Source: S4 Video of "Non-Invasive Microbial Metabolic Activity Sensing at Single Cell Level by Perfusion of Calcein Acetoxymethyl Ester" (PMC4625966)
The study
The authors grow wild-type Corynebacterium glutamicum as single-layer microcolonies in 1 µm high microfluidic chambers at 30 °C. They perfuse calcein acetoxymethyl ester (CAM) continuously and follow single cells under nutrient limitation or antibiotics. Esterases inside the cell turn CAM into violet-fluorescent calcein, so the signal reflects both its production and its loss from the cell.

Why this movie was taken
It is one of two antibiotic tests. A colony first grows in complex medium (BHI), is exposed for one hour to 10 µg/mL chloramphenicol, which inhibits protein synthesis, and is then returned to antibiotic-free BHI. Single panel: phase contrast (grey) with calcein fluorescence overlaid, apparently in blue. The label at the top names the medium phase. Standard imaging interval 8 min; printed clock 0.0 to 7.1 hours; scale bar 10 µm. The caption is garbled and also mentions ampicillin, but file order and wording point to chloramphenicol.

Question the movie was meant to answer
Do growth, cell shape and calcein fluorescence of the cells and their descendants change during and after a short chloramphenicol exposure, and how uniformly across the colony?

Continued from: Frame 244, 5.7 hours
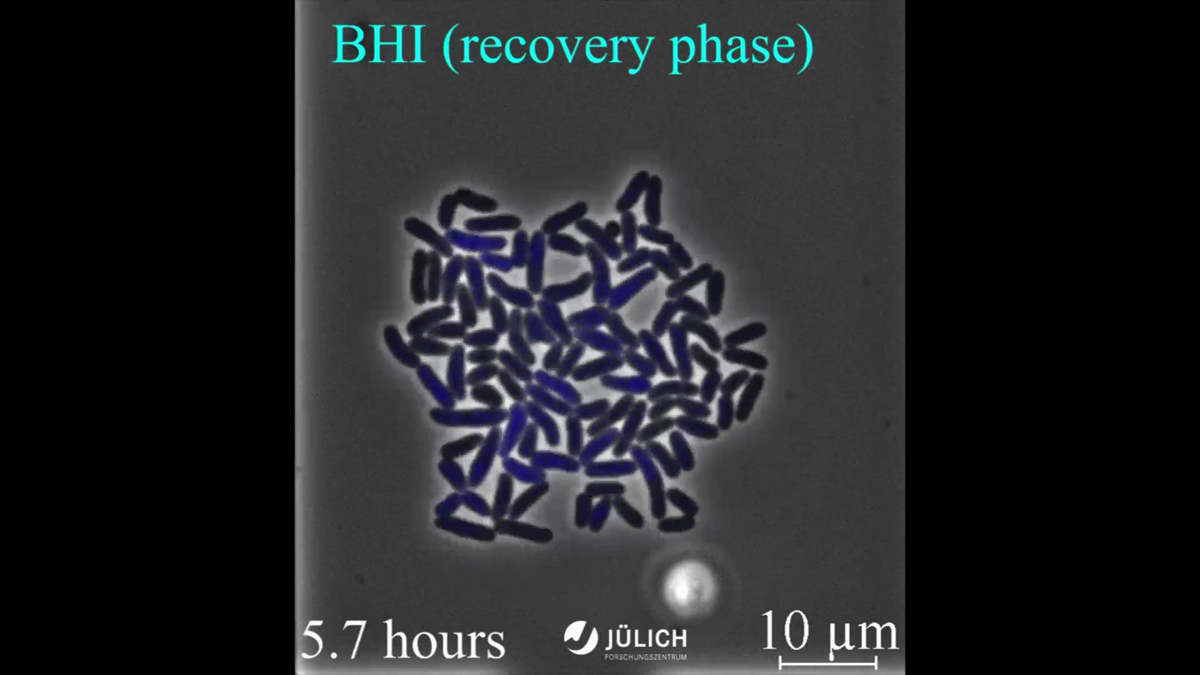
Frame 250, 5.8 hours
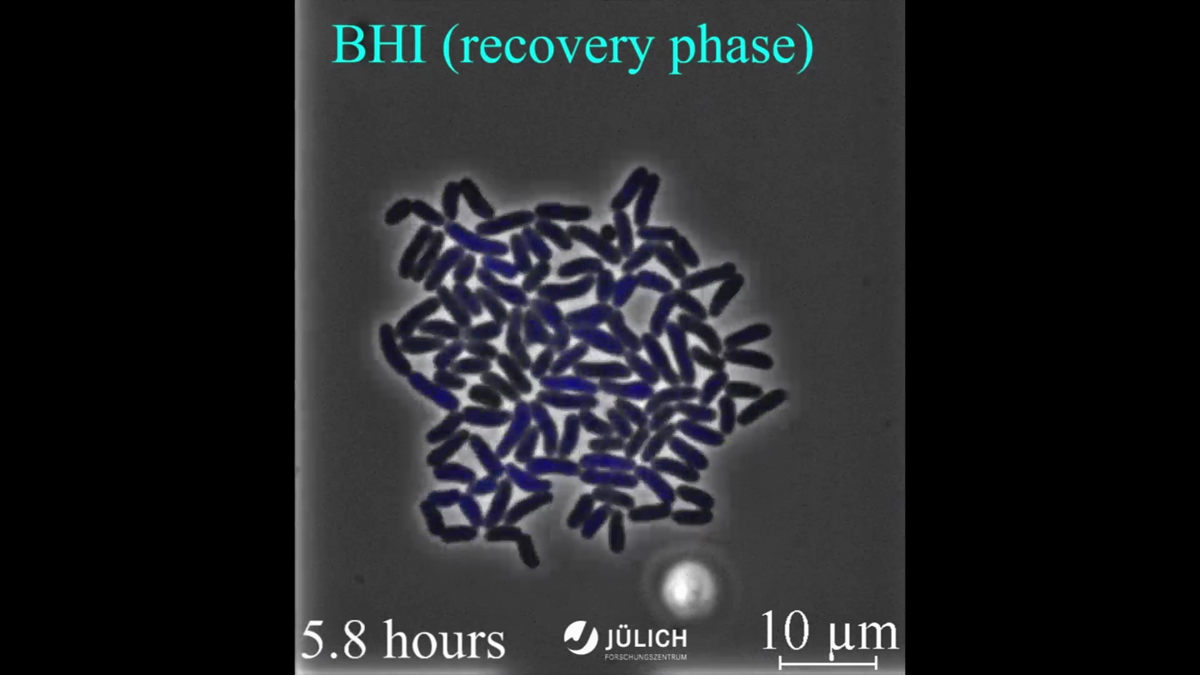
The colony keeps growing exponentially, and a burst of separations within about eight minutes brings it to roughly 110–115 cells, consistent with a doubling of about 50 minutes. The long left rod splits at last into two angled daughters, so its earlier delay was late separation rather than division failure, and a mature septum was probably already in place. Margin rods at the upper left and lower edge snap too, as does the long curved rod at the lower right. The stored wall tension released at such sites probably helps turn neighbours: a bright central pair swings to a new angle, still side by side.

A bright upper rod bordering the internal gap divides into a brighter and a somewhat dimmer daughter, another modest sister difference. The long bright upper-left cell stays undivided at just over 6 µm and fades slightly, too small a change to interpret alone. One outer left rod retains clear calcein, so position at the margin does not dictate dimness. No cell lyses.

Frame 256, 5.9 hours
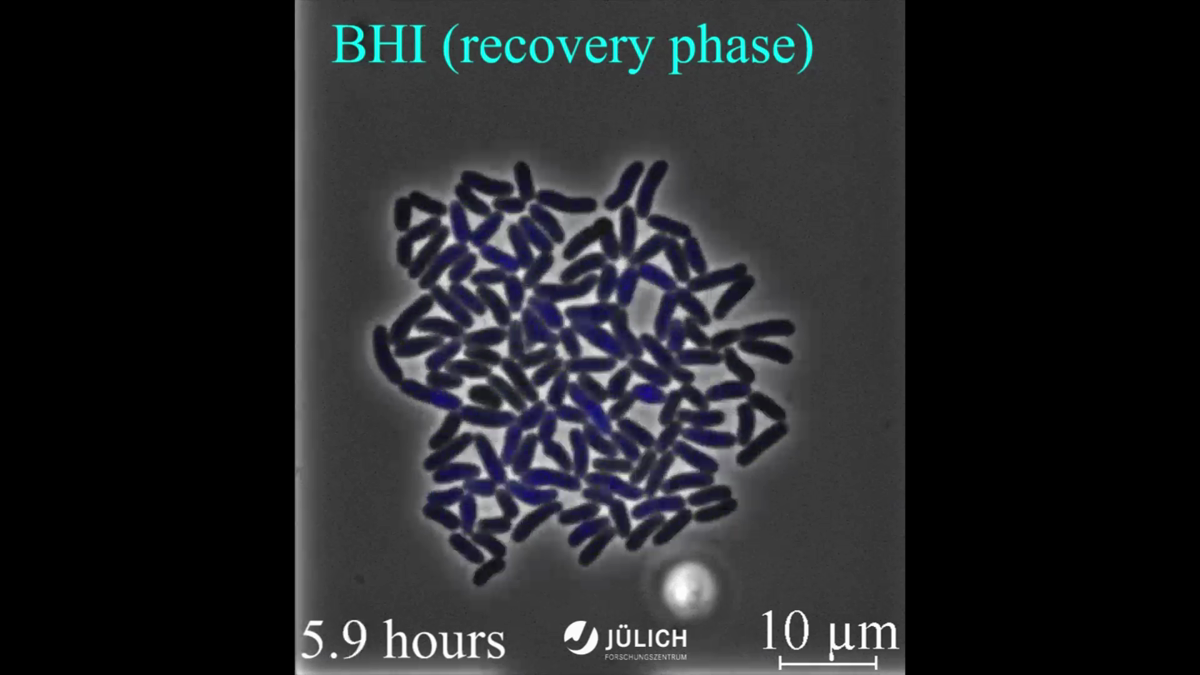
Calcein differences between sisters again arise before they snap apart, as in the recovering cells at 2.7 to 2.9 hours. At 5.8 hours the right-hand central rod was already brighter in one half; now that half has become a short, very bright cell, with the dimmer other half probably the rod beside it. Calcein should spread through an open cytoplasm in well under a second, so a closed septum had probably already made two compartments with unequal uptake, cleavage or export. The clear left marginal rod shows the same pattern, with its inner half bright and its outer half dim while the two remain end to end. Dimming therefore does not require separation to expose a new pole.

The long bright upper-left cell finally splits into a V of two moderately bright daughters, so its fading may partly reflect late septation. Snaps at several other sites turn the brightest central rod diagonal and bring the colony to roughly 125 cells, consistent with continued 50-minute doubling. No lysis is visible.

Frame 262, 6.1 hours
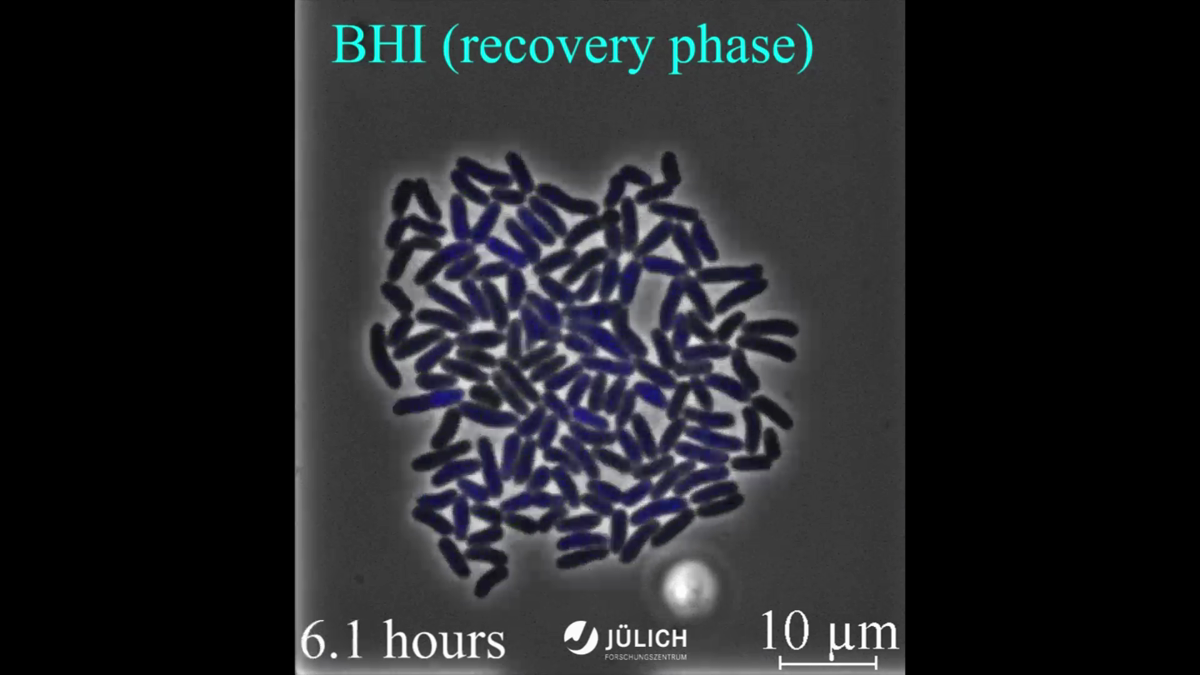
Sister cells can keep different calcein levels while still attached end to end, so the left marginal pair supports the closed-septum reading. Its inner half remains bright and its outer half dim about eight minutes later, with roughly a threefold difference, far longer than dye would need to even out through a shared cytoplasm. The pair has swung away from the curved rod above but has not itself snapped.

The bright central diagonal rod, already brighter toward its lower end, has probably divided into a short bright cell and a dimmer sister, another difference that seems to precede separation. The very bright short cell to its right lengthens slightly and dims, perhaps more than dilution explains, so high calcein appears transient rather than fixed.

A burst of snapping brings the colony to roughly 140 cells, matching continued 50-minute doubling. The two parallel rods at the upper margin both split, suggesting that closely related cells can still divide nearly in step. Dim marginal rods divide readily, and no lysis is visible.

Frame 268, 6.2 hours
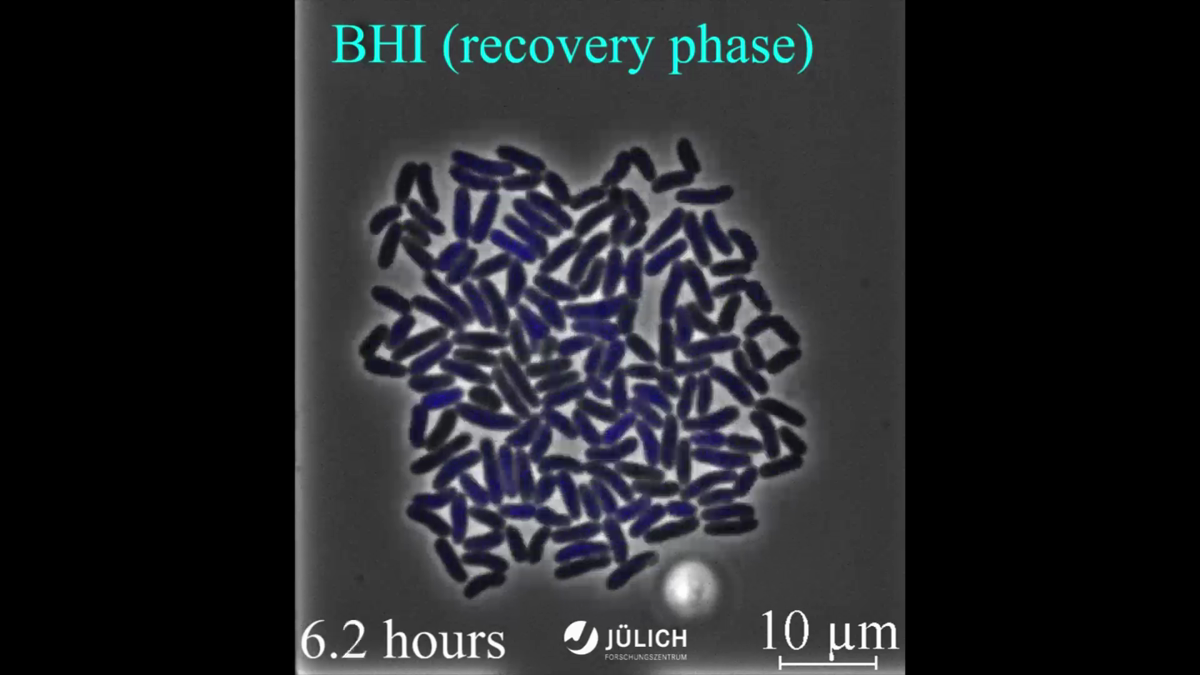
Snapping now completes divisions that were already partitioned. The left marginal pair finally splits, its dimmer outer half folding down beneath the inner half, which stays bright. The calcein difference therefore persisted from before separation into two visibly distinct cells, strong support for the closed-septum reading.

At the right margin, the two near-parallel rods both split and their four daughters fold into a ring around a small gap. The pair of long rods above them also appears to split. Probable sisters are thus still dividing nearly in step, perhaps because they inherit similar size and cell-cycle stage, even though synchrony across the colony has faded. Single rods at the left and lower edges also form Vs, bringing the colony to roughly 155–160 cells, as 50-minute doubling predicts.

Growth and turning push neighbours inward, narrowing the internal gap. The brightest central cells shift and some of their signal weakens, but rearrangement makes lineage uncertain. Dim marginal cells still divide, and none visibly lyses.

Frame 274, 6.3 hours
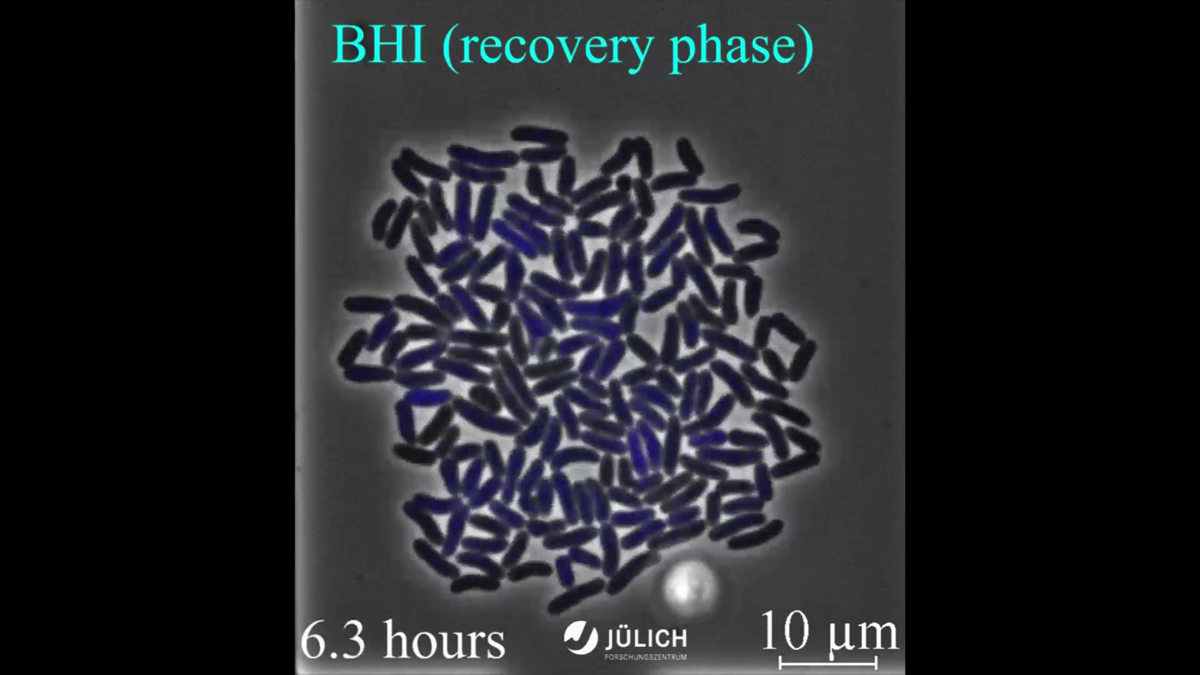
The colony keeps growing exponentially, and a burst of separations within this eight-minute step brings it to roughly 175 cells, about what continued 50-minute doubling predicts. Growth and snapping also reshape it. The probable descendants of a stacked pair at the upper margin fold into a new V and two upright rods, the left margin advances about 2 µm, and cells swing into the internal gap and nearly fill it. Single-layer confinement leaves expansion only sideways, so new biomass both fills gaps and pushes the edge outward.

Calcein remains uneven despite shared medium. The bright left marginal cell stays almost three times brighter than its folded sister, so their difference outlasts separation by about eight minutes. Two bright rods now lie side by side below the centre, but turning makes it uncertain whether they are sisters.

The short, broad, calcein-poor cell near the left is the end daughter cut off at 5.1 hours. It lengthened from about 2.8 to 3.7 µm by 5.8 hours and has hardly grown since, while its bright sister grew to over 7 µm and divided. One daughter of a healthy-looking division has thus nearly arrested. A pale central cell, already present at 6.2 hours, may be tilted or losing density; I see no clear lysis.

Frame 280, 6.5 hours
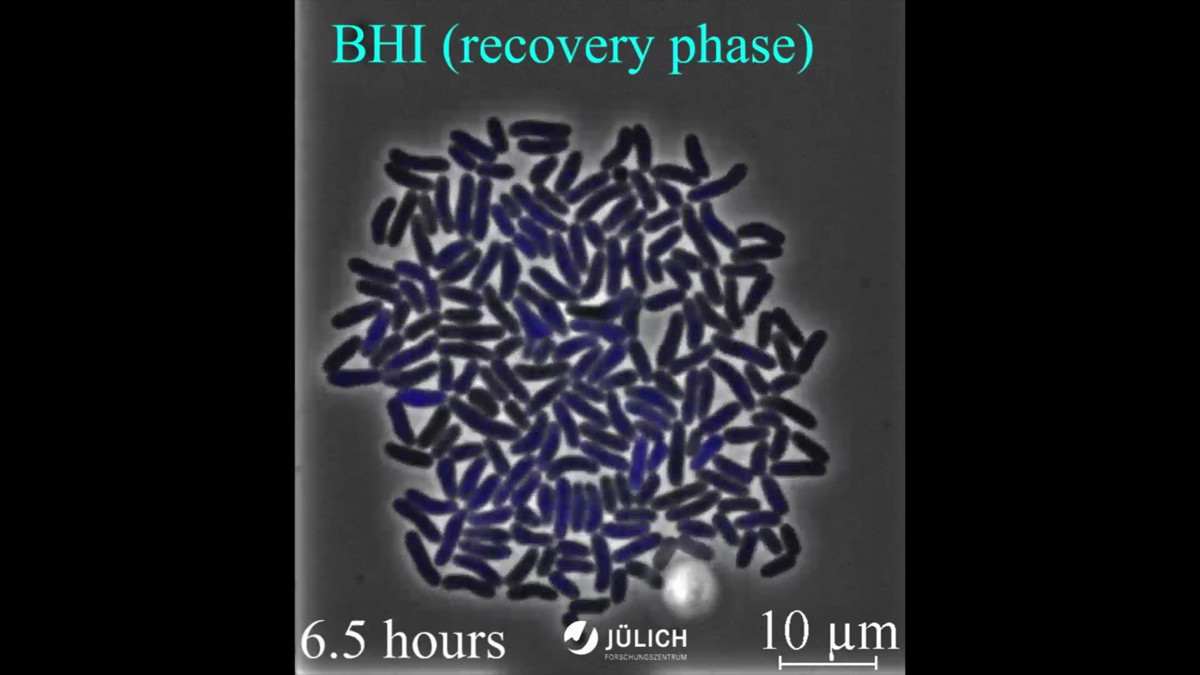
The colony keeps growing exponentially, reaching roughly 195 to 200 cells, close to what a 50-minute doubling predicts. At the upper margin both stacked rods snap, giving four daughters and again suggesting that close neighbours, probably kin, divide in step. Expansion pushes the left and right margins out by about 1 to 1.5 µm, opens the right marginal ring and packs a row of parallel rods into a gap toward the lower edge.

One compartment of a bright cell suddenly empties. The long central rod held calcein along its whole length at 6.3 hours; eight minutes later one half, about 3.5 µm long, is almost at background, dark and slightly narrowed, while the other half, still joined end to end, keeps about half the earlier signal. Dilution cannot do this, and the sharp border implies a closed septum between them. Total loss from one daughter with narrowing suggests its membrane has become leaky and it has lost turgor, though very active export cannot be excluded. It has not burst, since it stays dense.

The bright left marginal cell still outshines its sister, some 16 minutes after separation, so some differences are more stable. The short, broad left cell again barely lengthens. Two cells at the lower edge look pale, probably from the bright object's halo rather than lysis.

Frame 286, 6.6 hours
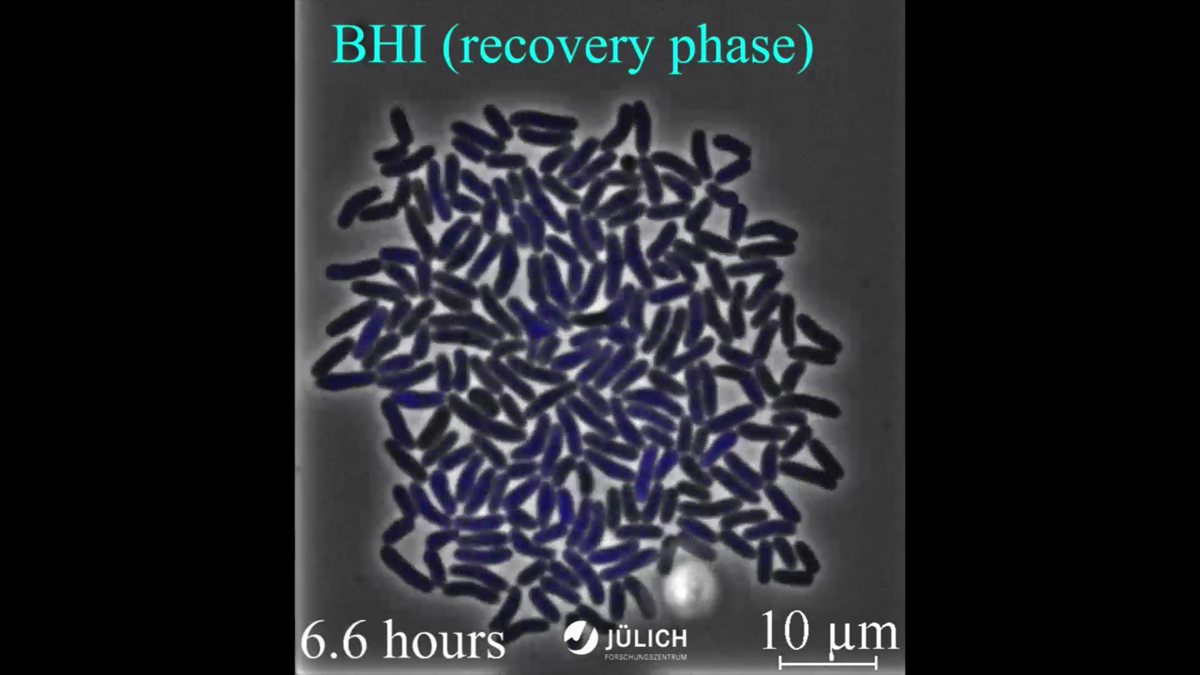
The colony keeps growing exponentially, with roughly 220 cells after this eight-minute step, consistent with 50-minute doubling. At the upper right margin a curved rod snaps into a tight V, the right-margin cell also opens into two angled daughters, and an upper-left rod gives an upright daughter. By contrast, the long upper-margin rod lengthens from about 6 to 6.7 µm without snapping, so division timing still varies.

Expansion pushes the margins out by about 1–1.5 µm, and turning rods occupy much of the gap right of centre while fresh openings form elsewhere. The central half-cell that emptied of calcein stays dark, narrow and near background, and it does not lengthen while its dye-holding partner remains attached. That persistence favours lasting damage over a passing burst of export.

The bright left marginal cell finally dims although it lengthens little, so dilution alone probably cannot explain the loss; faster export or less production is likelier. Two bright rods below and right of centre retain strong calcein. The short, broad left cell again barely elongates, so two cells now stand out from widespread recovery, both nearly dye-free.

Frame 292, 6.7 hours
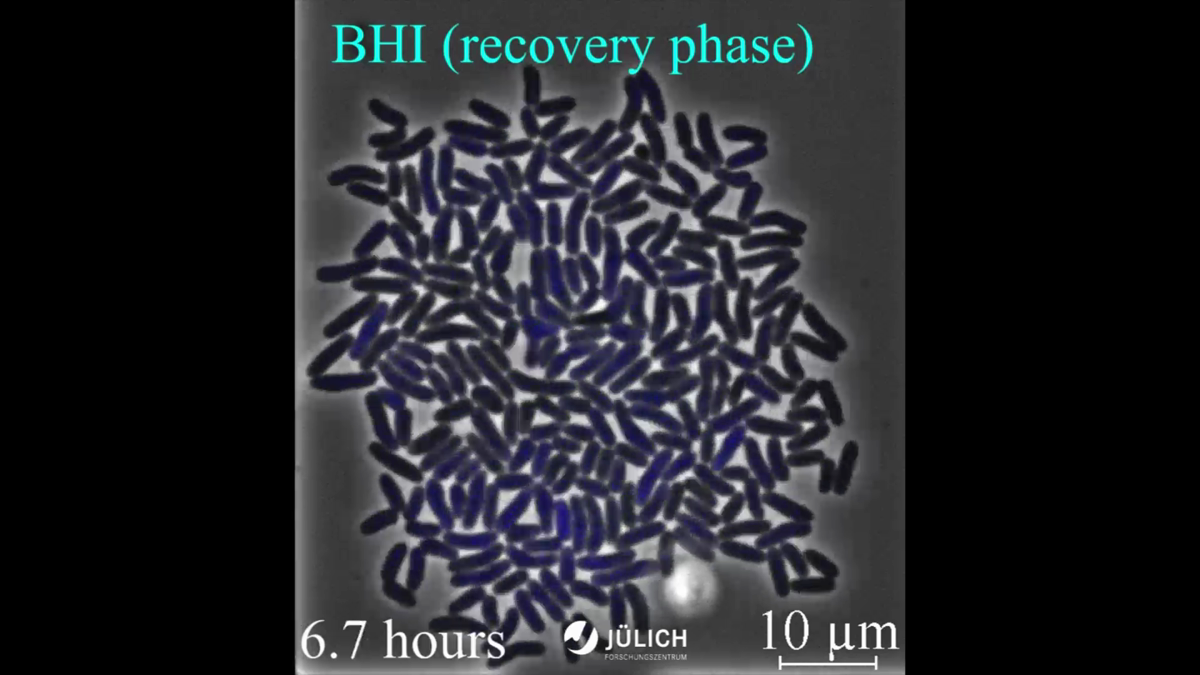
The colony is still growing exponentially, and another eight-minute burst of separations brings it to roughly 245–250 cells, in line with 50-minute doubling. At the upper margin, the long rod that lengthened without dividing now snaps into an upright daughter of about 4 µm and a shorter angled one, so its septum was probably maturing during that delay. The curved upper-left rod and rods on the right margin also split. Swinging daughters carry the upper edge outward by about 3 µm, farther than elongation alone should in this time, so snapping itself helps spread the colony.

Calcein stays uneven. The former bright left marginal cell dims further as neighbours divide, while a nearby left cell and the two bright rods below and right of centre retain much of theirs. The dark, tapered central cell that emptied by 6.5 hours neither grows nor regains dye and leaves a gap beside it, as a damaged cell would. The wedge-shaped calcein patch nearby is a different object: it keeps roughly three times the colony's typical signal, so its envelope still holds dye. The short, broad left cell remains little changed in size, so its slow growth persists.

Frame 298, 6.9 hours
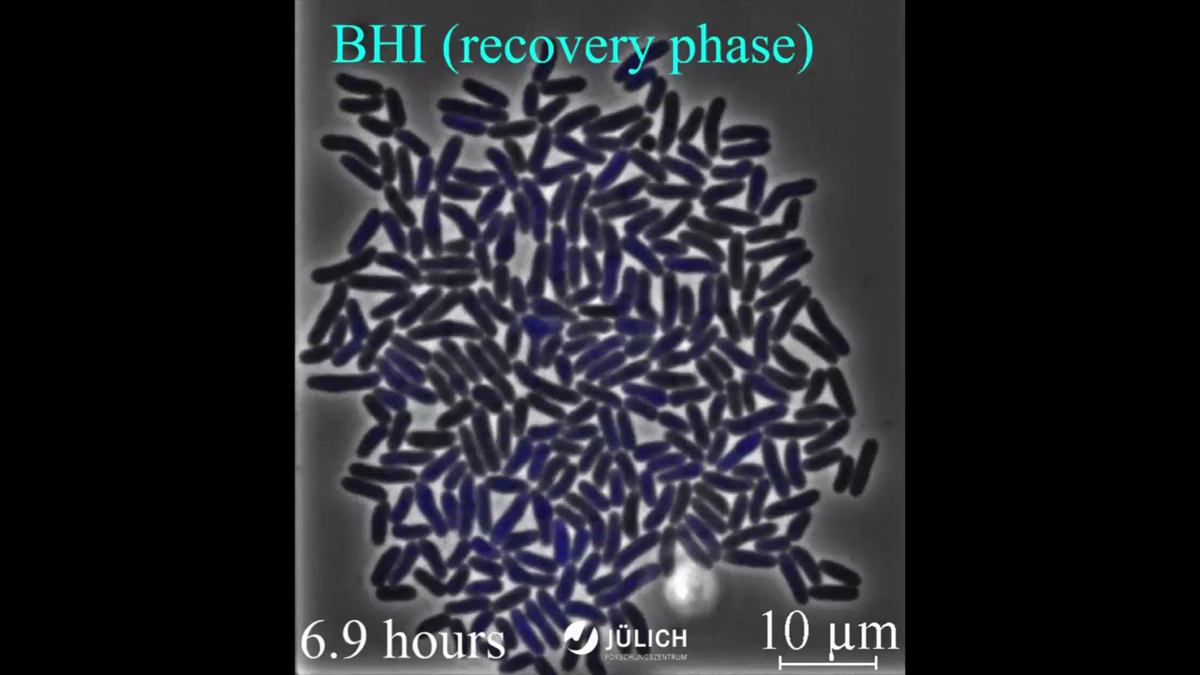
The colony is still growing exponentially 4.8 hours after the drug phase, and another round of separations brings it to roughly 275 cells, near what 50-minute doubling predicts; cells at the lower edge now leave the view, so this is a minimum. Upper-left margin rods open into angled daughters and the V at the upper margin is thrown over and outward, while a free-lying right-margin pair is pushed out by about 2 µm. The long left-margin rod instead lengthens from about 6.5 to just over 7 µm without snapping, probably with its septum still maturing.

The dark central cell remains about 3.5 µm long and nearly free of calcein, with its brighter partner still end to end. The gap above it closes because growing neighbours move in, not because the cell has recovered. The wedge-shaped calcein patch beside it persists.

Of the two bright rods below and right of centre, one elongates and stays bright; the other can no longer be followed, and only dimmer rods occupy its place. Division or dye loss could explain that. The short, broad left cell still barely grows, but its calcein has risen from near background to about the colony's typical level. If so, it is intact and cleaving CAM, unlike the dark central cell.

